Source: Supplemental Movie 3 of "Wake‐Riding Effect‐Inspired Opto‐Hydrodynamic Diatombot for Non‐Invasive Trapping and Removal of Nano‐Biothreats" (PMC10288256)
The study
The authors use scanning optical tweezers (1064 nm laser) to rotate and steer a single cell of the three-armed, non-motile diatom Phaeodactylum tricornutum, and test how the spinning cell and the flow around it affect viruses, bacteria and mycoplasmas in small chambers and cell cultures.

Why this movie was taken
It is the adenovirus test (label in frame: "Adenoviruses"; particles about 90–100 nm). One greyscale light-microscope view shows a disc-shaped microfluidic chamber (stated as 100 µm wide, 50 µm deep) with a side channel on the right. It holds one diatom and adenoviruses; no cultured cells are mentioned. There is no fluorescent marker. The viruses are too small to see clearly, so the authors added yellow arrowheads frame by frame at the positions they assigned to them; the arrowheads are annotation, not signal. Trap settings: 50 mW, 8 kHz; the laser can be switched off or changed to a weaker central trap. Recorded at 60 frames per second; no clock is printed and playback speed is not stated. Scale bar 10 µm.

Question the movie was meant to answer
Does the optically driven diatom change where the marked adenoviruses are, and if so, how, when and where?

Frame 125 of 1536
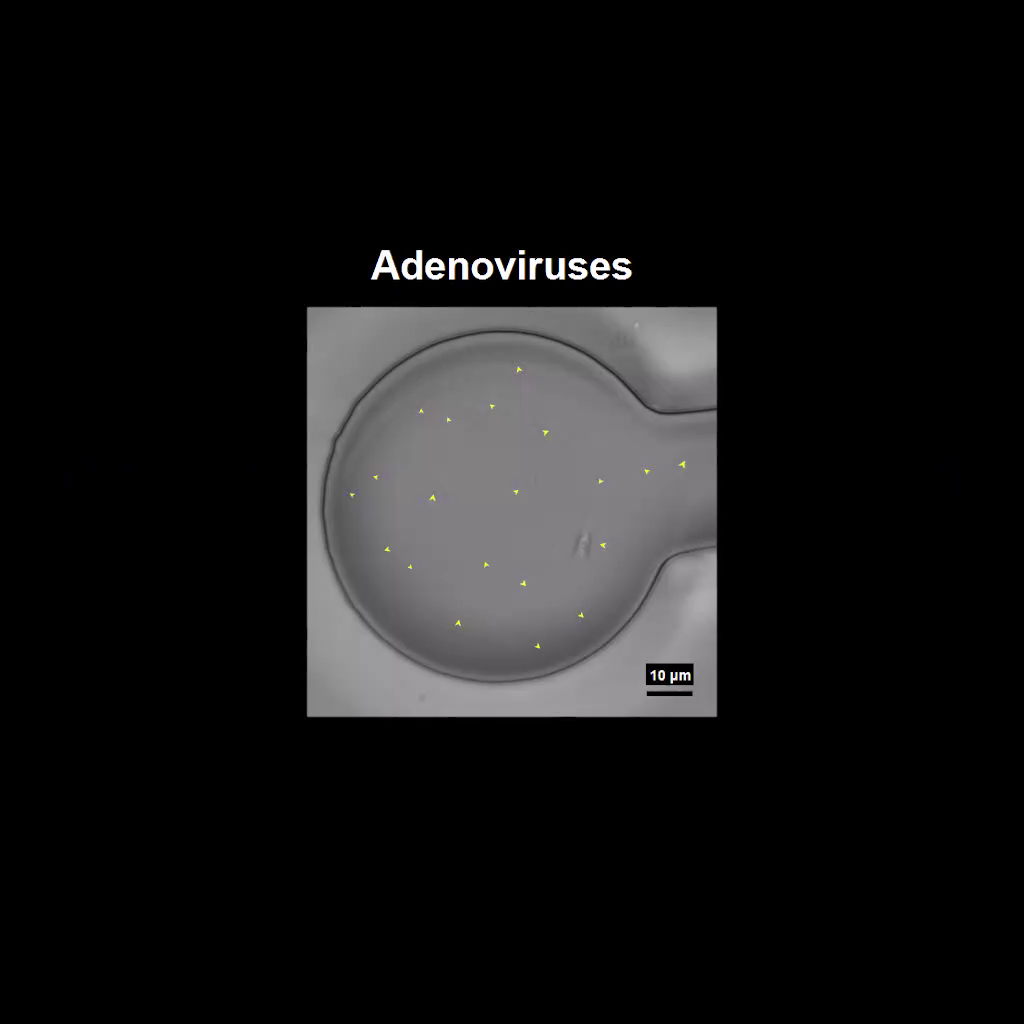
The system is one living diatom sharing a fluid-filled chamber, open to a side channel, with adenoviruses. *Phaeodactylum tricornutum* in its three-armed form cannot swim, so any sustained circling or travel should come from the scanned laser, which pulls on arms that refract light more strongly than water. At this size viscosity dominates: a moving cell drags fluid around with it, and the flow fades within a few cell lengths and stops when the drive stops. Adenovirus capsids have no motility, and with no host cells here they should not multiply, so their positions can change only by Brownian motion, flow, optical force or sticking. Particles near 100 nm should diffuse a few micrometres in a second, so the test is whether the driven diatom adds directed movement to that wandering.

At this point the viruses are dispersed. About twenty marked positions spread from the far wall to the side-channel mouth, with no ring or cluster around the diatom, though one lies within about 5 µm of it. The diatom sits off-centre, toward the channel, as a faint elongated body whose arms are not resolved. That blur could be rotation, defocus or frame blending, so one frame cannot show whether it is being driven. The capsids themselves are not visible; their distribution rests on the authors' markers.

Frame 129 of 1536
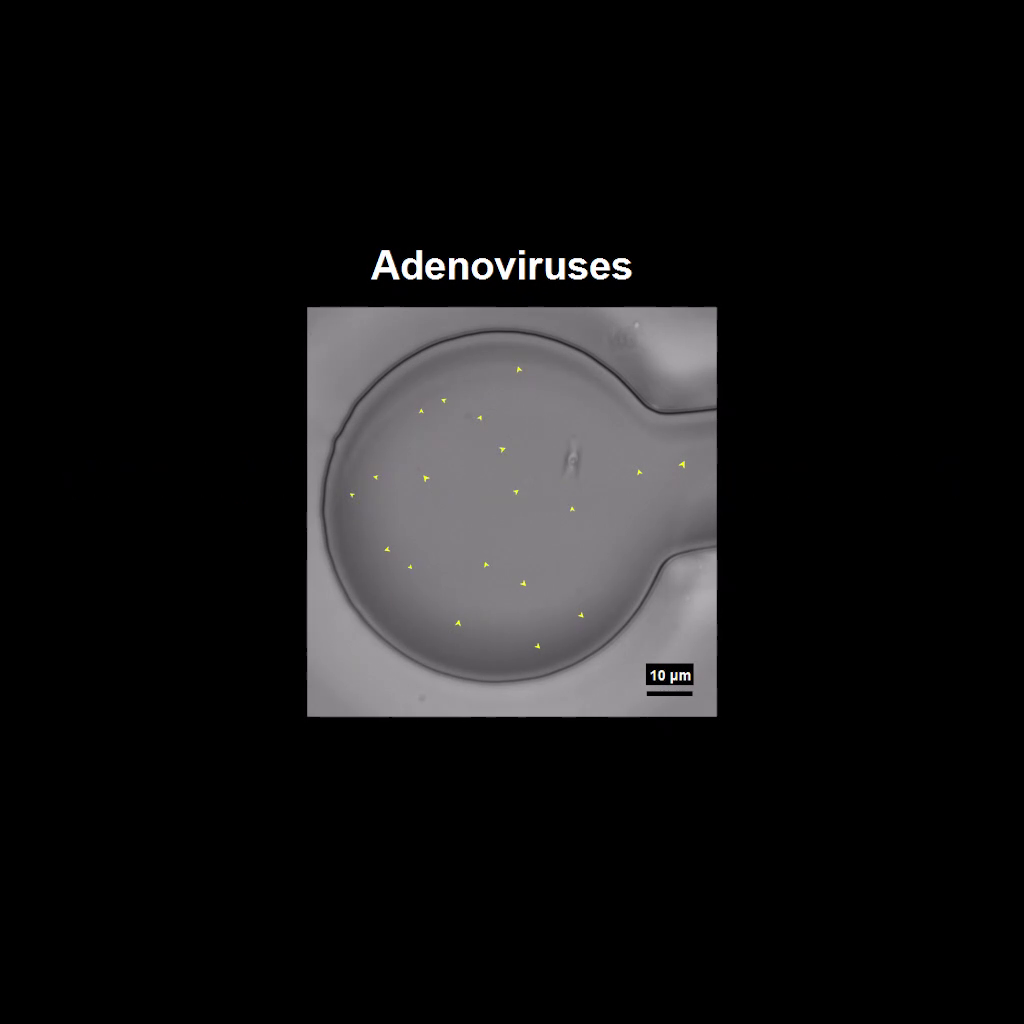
The diatom is being driven round a curve. Within these few frames a cell that cannot swim moves about 10 µm toward the channel mouth and then about 17 µm back along the upper side, covering more than half a turn of an arc roughly 8 µm in radius, anticlockwise in this view. Scanned-trap steering is the likely cause, since Brownian motion is far too weak to move a cell this size so far so fast. Its long axis keeps nearly the same orientation while its position swings round, so the cell is carried about a point outside itself rather than pivoting on the spot.

The adenovirus marked beside it lost its marker as the diatom left, while the other 19 remain. Capture on the cell or in its local flow could explain that, but so could drift out of focus or an annotation choice.

Six other markers moved about 2–10 µm in mixed directions, mostly far from the arc, so they do not yet test for a swirl; the rest held still. Free capsids should all jiggle, and a 10 µm jump between neighbouring frames exceeds real-time diffusion, so the markers are probably updated in steps.

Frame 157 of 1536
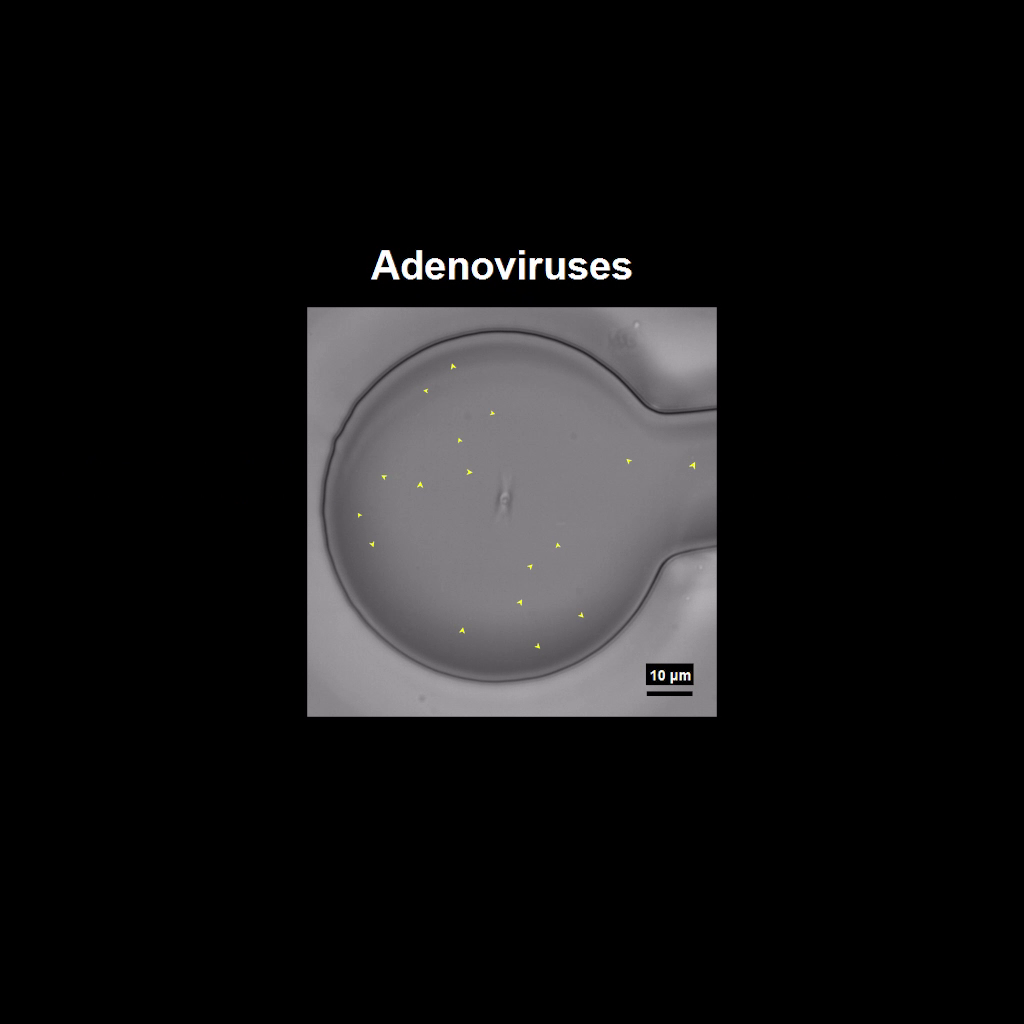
The trap carries the diatom round and round a loop while sliding the loop inward from the channel side. The cell completes about two turns, always anticlockwise, at a radius near 8 µm and about one turn per 11–12 frames; what look like reversals between widely spaced frames are opposite sides of the loop. In a sister movie with a printed clock a single diatom makes a similar loop in about 0.18 s, so the rate here is probably near five turns per second. The long axis stays aligned, so this is revolution without visible in-plane turning.

The fluid appears to follow. Near the loop 13 of 17 marker shifts run anticlockwise, and a faint speck beside one marker is carried the same way, much more slowly than the cell. Viscous drag would do this, although the speck could be a clump or debris rather than one capsid. Farther out the shifts are mixed.

Marked adenoviruses fall from 19 to 17. One marker vanishes with the cell about 5–7 µm away, and another disappears at 8–9 µm but a marker returns nearby almost at once, beside the speck. Local loss is plausible, but a missing marker need not mean capture.

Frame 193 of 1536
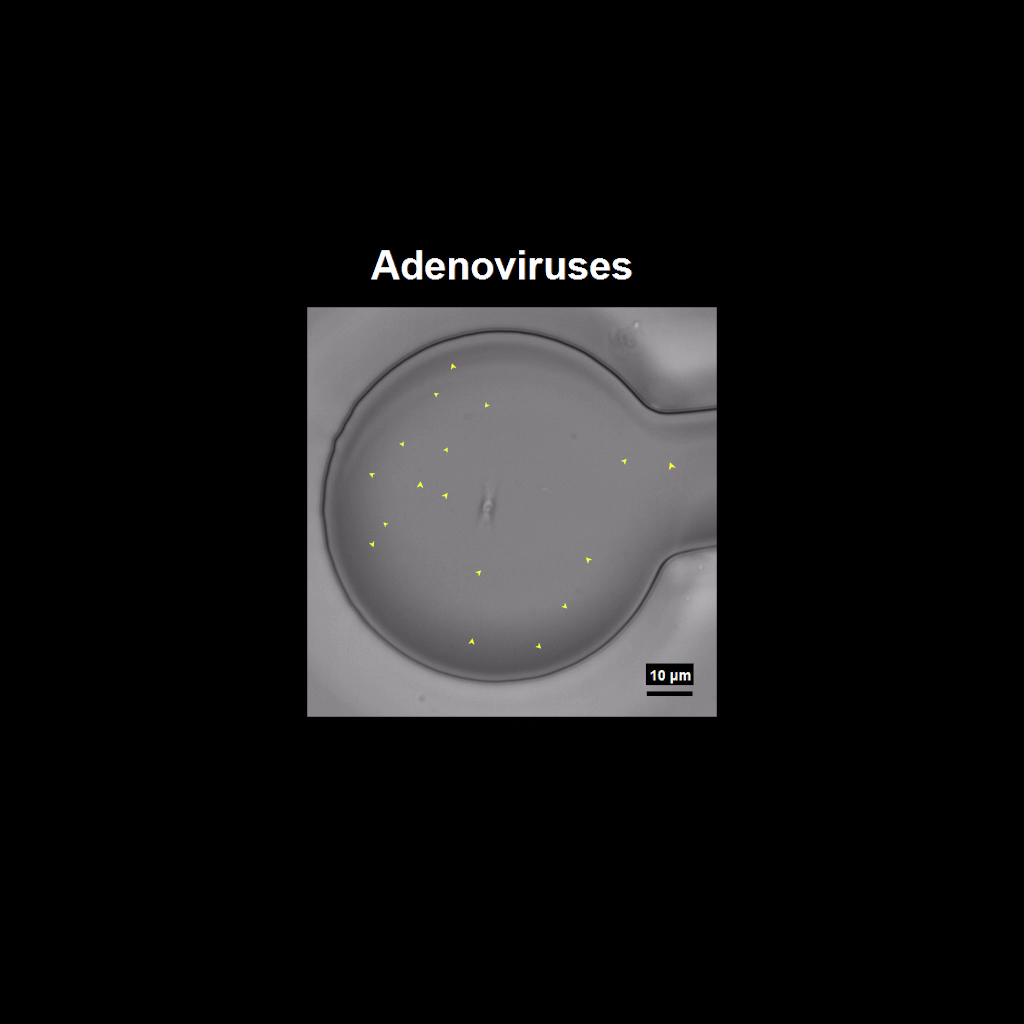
The diatom keeps circling, about three anticlockwise turns on the same loop, as the trap moves the loop past the chamber centre toward the upper side. The apparent back-and-forth is this circuit sampled at different points. Its long axis still barely turns.

The nearby fluid is probably being swept round with it: eight of nine marker shifts close to the loop run anticlockwise, while shifts over 30 µm away show no preferred direction. The faint speck also continues round the loop's outer edge, at a small fraction of the cell's angular speed, as weak drag would produce.

Seventeen adenoviruses are still marked, after two losses, one replacement marker about 17 µm from the cell and one gain more than 30 µm away. The most telling loss is the marker that had accompanied the speck. It vanishes as the cell passes almost over its position, yet a similar unmarked speck is visible inside the loop soon afterwards. If it is the same object, a close pass removed the label but did not fix the particle to the cell. The other loss, about 17 µm away, and the distant gain probably reflect focus or annotation. Any gathering here is therefore not yet shown by marker counts alone.

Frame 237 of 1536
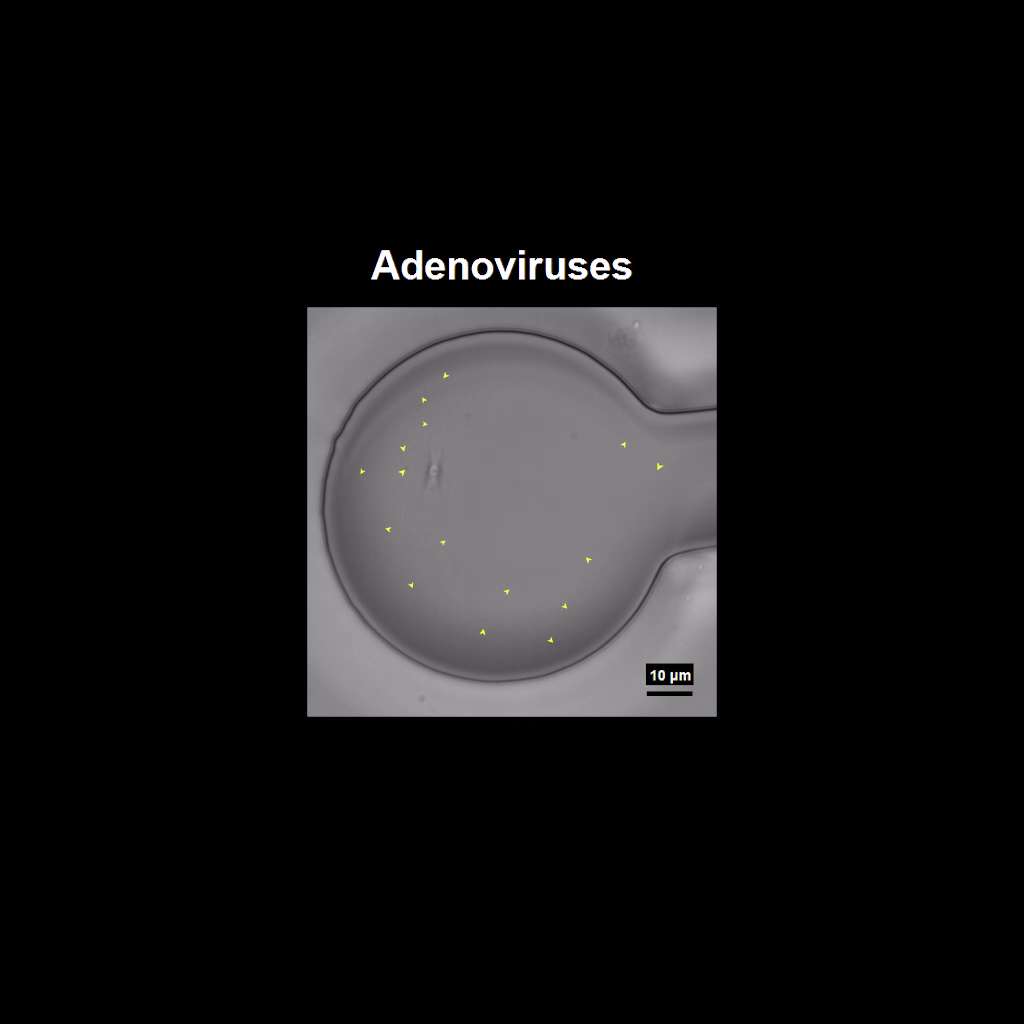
The trap shifts the diatom's loop across the chamber centre, so that the circling cell now reaches the half opposite the channel, where most marked adenoviruses lie. It makes about four anticlockwise turns at the same 8 µm radius while the loop centre moves roughly 10 µm. Its long axis stays aligned.

Marked adenoviruses fall from 17 to 16. The clearest nearby loss is a marker about 13 µm from the loop centre and 9–10 µm from the cell. That fits removal by the passing cell or its flow, but no capsid is seen attaching. Another marker appears beside the circuit and is still there with the cell less than 4 µm away, so proximity alone does not remove one. A loss near the far wall happens about 30 µm from the cell, together with the appearance of that inner marker, so a relabelled particle or refocusing is possible.

Near the loop the markers shift outward by about 2 µm on average, with no consistent swirl in this interval, unlike the previous ones. The advancing circuit may be pushing fluid ahead of it. The swept disc is almost free of markers, and nothing is seen to collect around the diatom.

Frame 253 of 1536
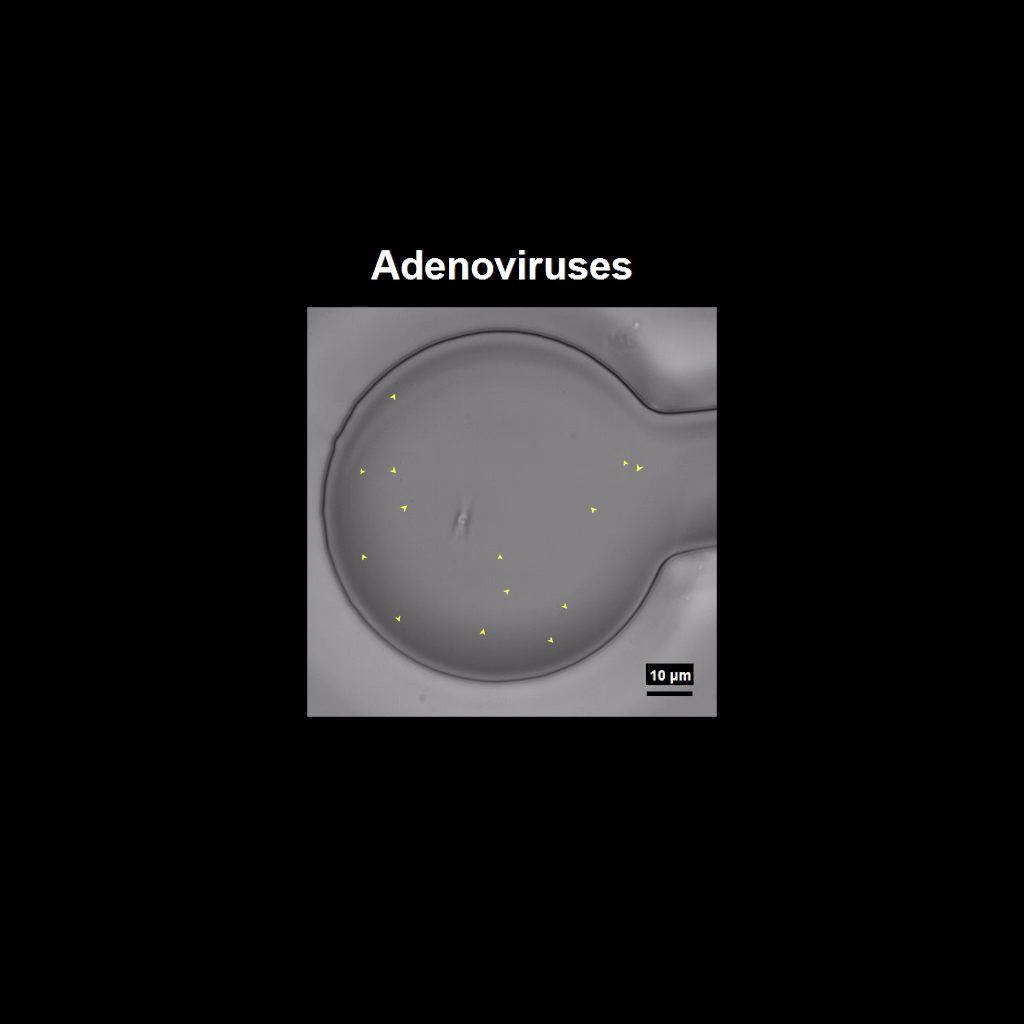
The trapped diatom now patrols the half of the chamber opposite the channel, and the adenoviruses marked there thin from 16 to 14. It completes slightly more than one further anticlockwise turn at a radius of about 8 µm, with its long axis tilting only slightly, so the cell still revolves without turning end over end.

Both net losses occur together, as the circling cell sweeps past the cluster near the far wall. The missing markers lay about 8 and 11 µm from it beforehand, although crowding makes identities uncertain. Capture by local flow is plausible, but no capsid is seen reaching the cell.

The survivors near the loop shift slightly outward on average, and two-thirds of these shifts run in the cell's own sense, as fluid pushed and dragged by the circuit would carry them. The interval ends with no marker within about 11 µm of the diatom, consistent with local clearing. However, one marker is replaced by another about 12 µm away, and others shift near the channel, over 30 µm from the cell, so diffusion or annotation still contributes.

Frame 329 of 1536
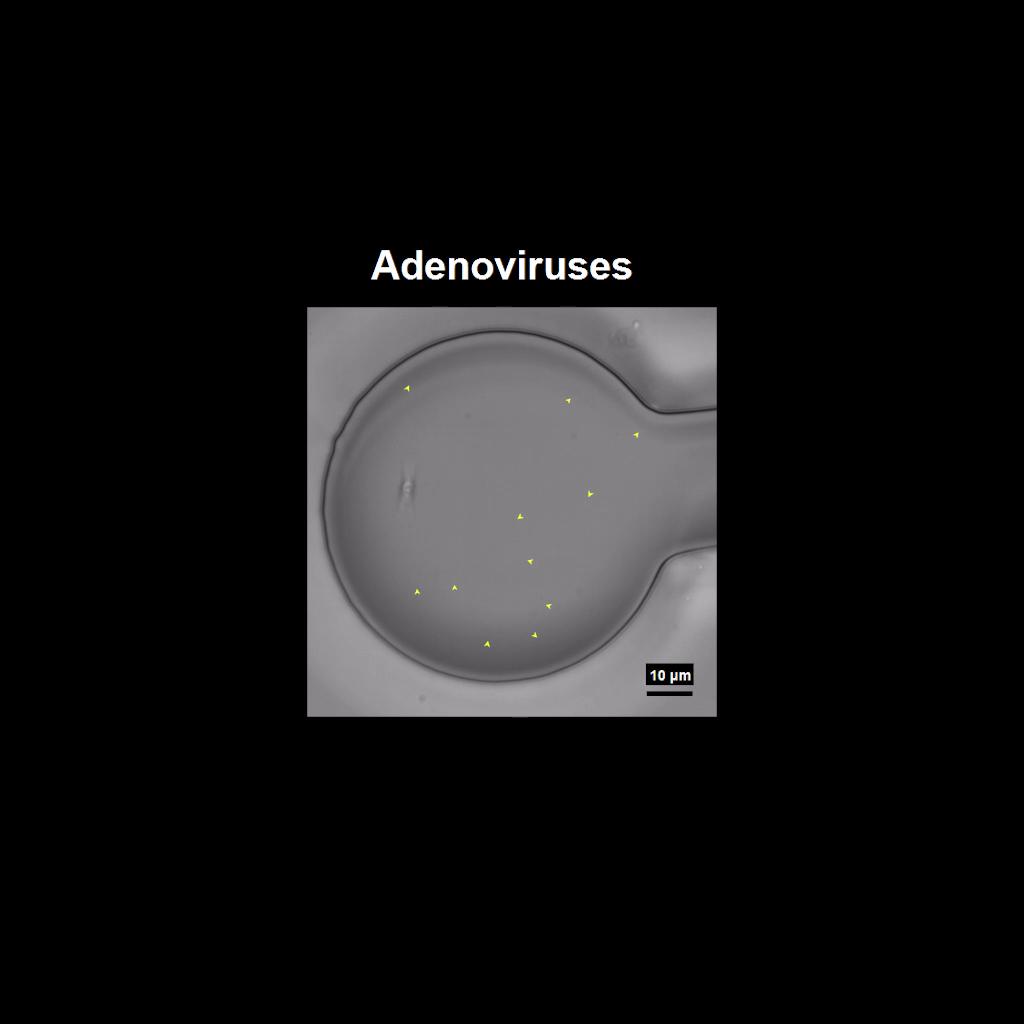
The diatom makes six or seven anticlockwise turns while the trap slides its loop toward the far wall and downward, and marked adenoviruses fall from 14 to 11. The loop keeps its 8 µm radius and pace, so the drive has not become gentler; only the loop's centre moves slowly, about 10 µm in all. The long axis tilts and straightens slightly.

The losses now line up with the circuit. Four markers go and one appears. Two of the inner losses happen where the cell was last about 9–10 µm away and next passes within 4–5 µm, and the marker near the far wall was last seen under 8 µm from it. The remaining inner loss involves markers that jump, so its identity is unclear. This supports short-range removal, encounter by encounter, although attachment is not resolved and lost focus could mimic it. The gain, over 40 µm away, is unrelated to contact.

The fluid response is clearer too: 14 of 18 shifts close to the loop run anticlockwise, about 2 µm on average, with no net inward pull. The swirl may carry capsids round into the cell's path without drawing them inward. The interval ends with no marker within about 20 µm of the diatom.

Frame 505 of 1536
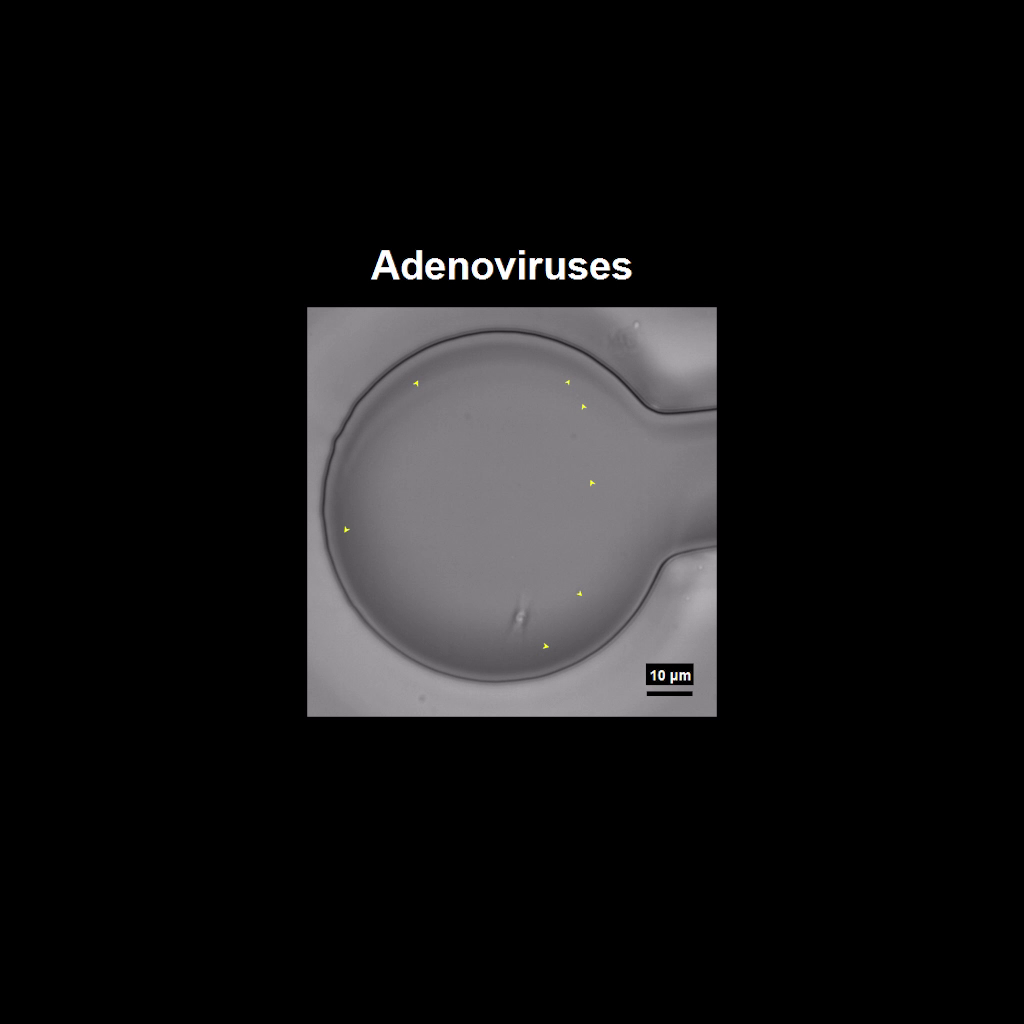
The circling diatom works through the lower part of the chamber, and its interior loses marked adenoviruses as the count falls from 11 to 7. Over about fifteen anticlockwise turns the trap takes the loop from the far-wall side across the lower chamber toward the channel side. The long axis again tilts only slightly.

This interval gives the strongest sign so far that the cell drags fluid round with it. Of 29 marker shifts near the loop, 26 run anticlockwise, by about 2.5 µm on average, while distant shifts are mixed. The motion is round the loop, not toward its centre, so drag could bring capsids into the cell's path, but something else must hold them.

The losses cluster along that path. Five near the circuit occur with the cell last seen about 4–12 µm from the marker, although some markers jump or reappear at the same moment, so disappearance need not mean capture and attachment is not visible.

All seven survivors lie in the outer half of the radius, mostly near the wall, where the loop has reached less. Two persist about 8 and 14 µm from the diatom, so proximity alone does not remove a virus.

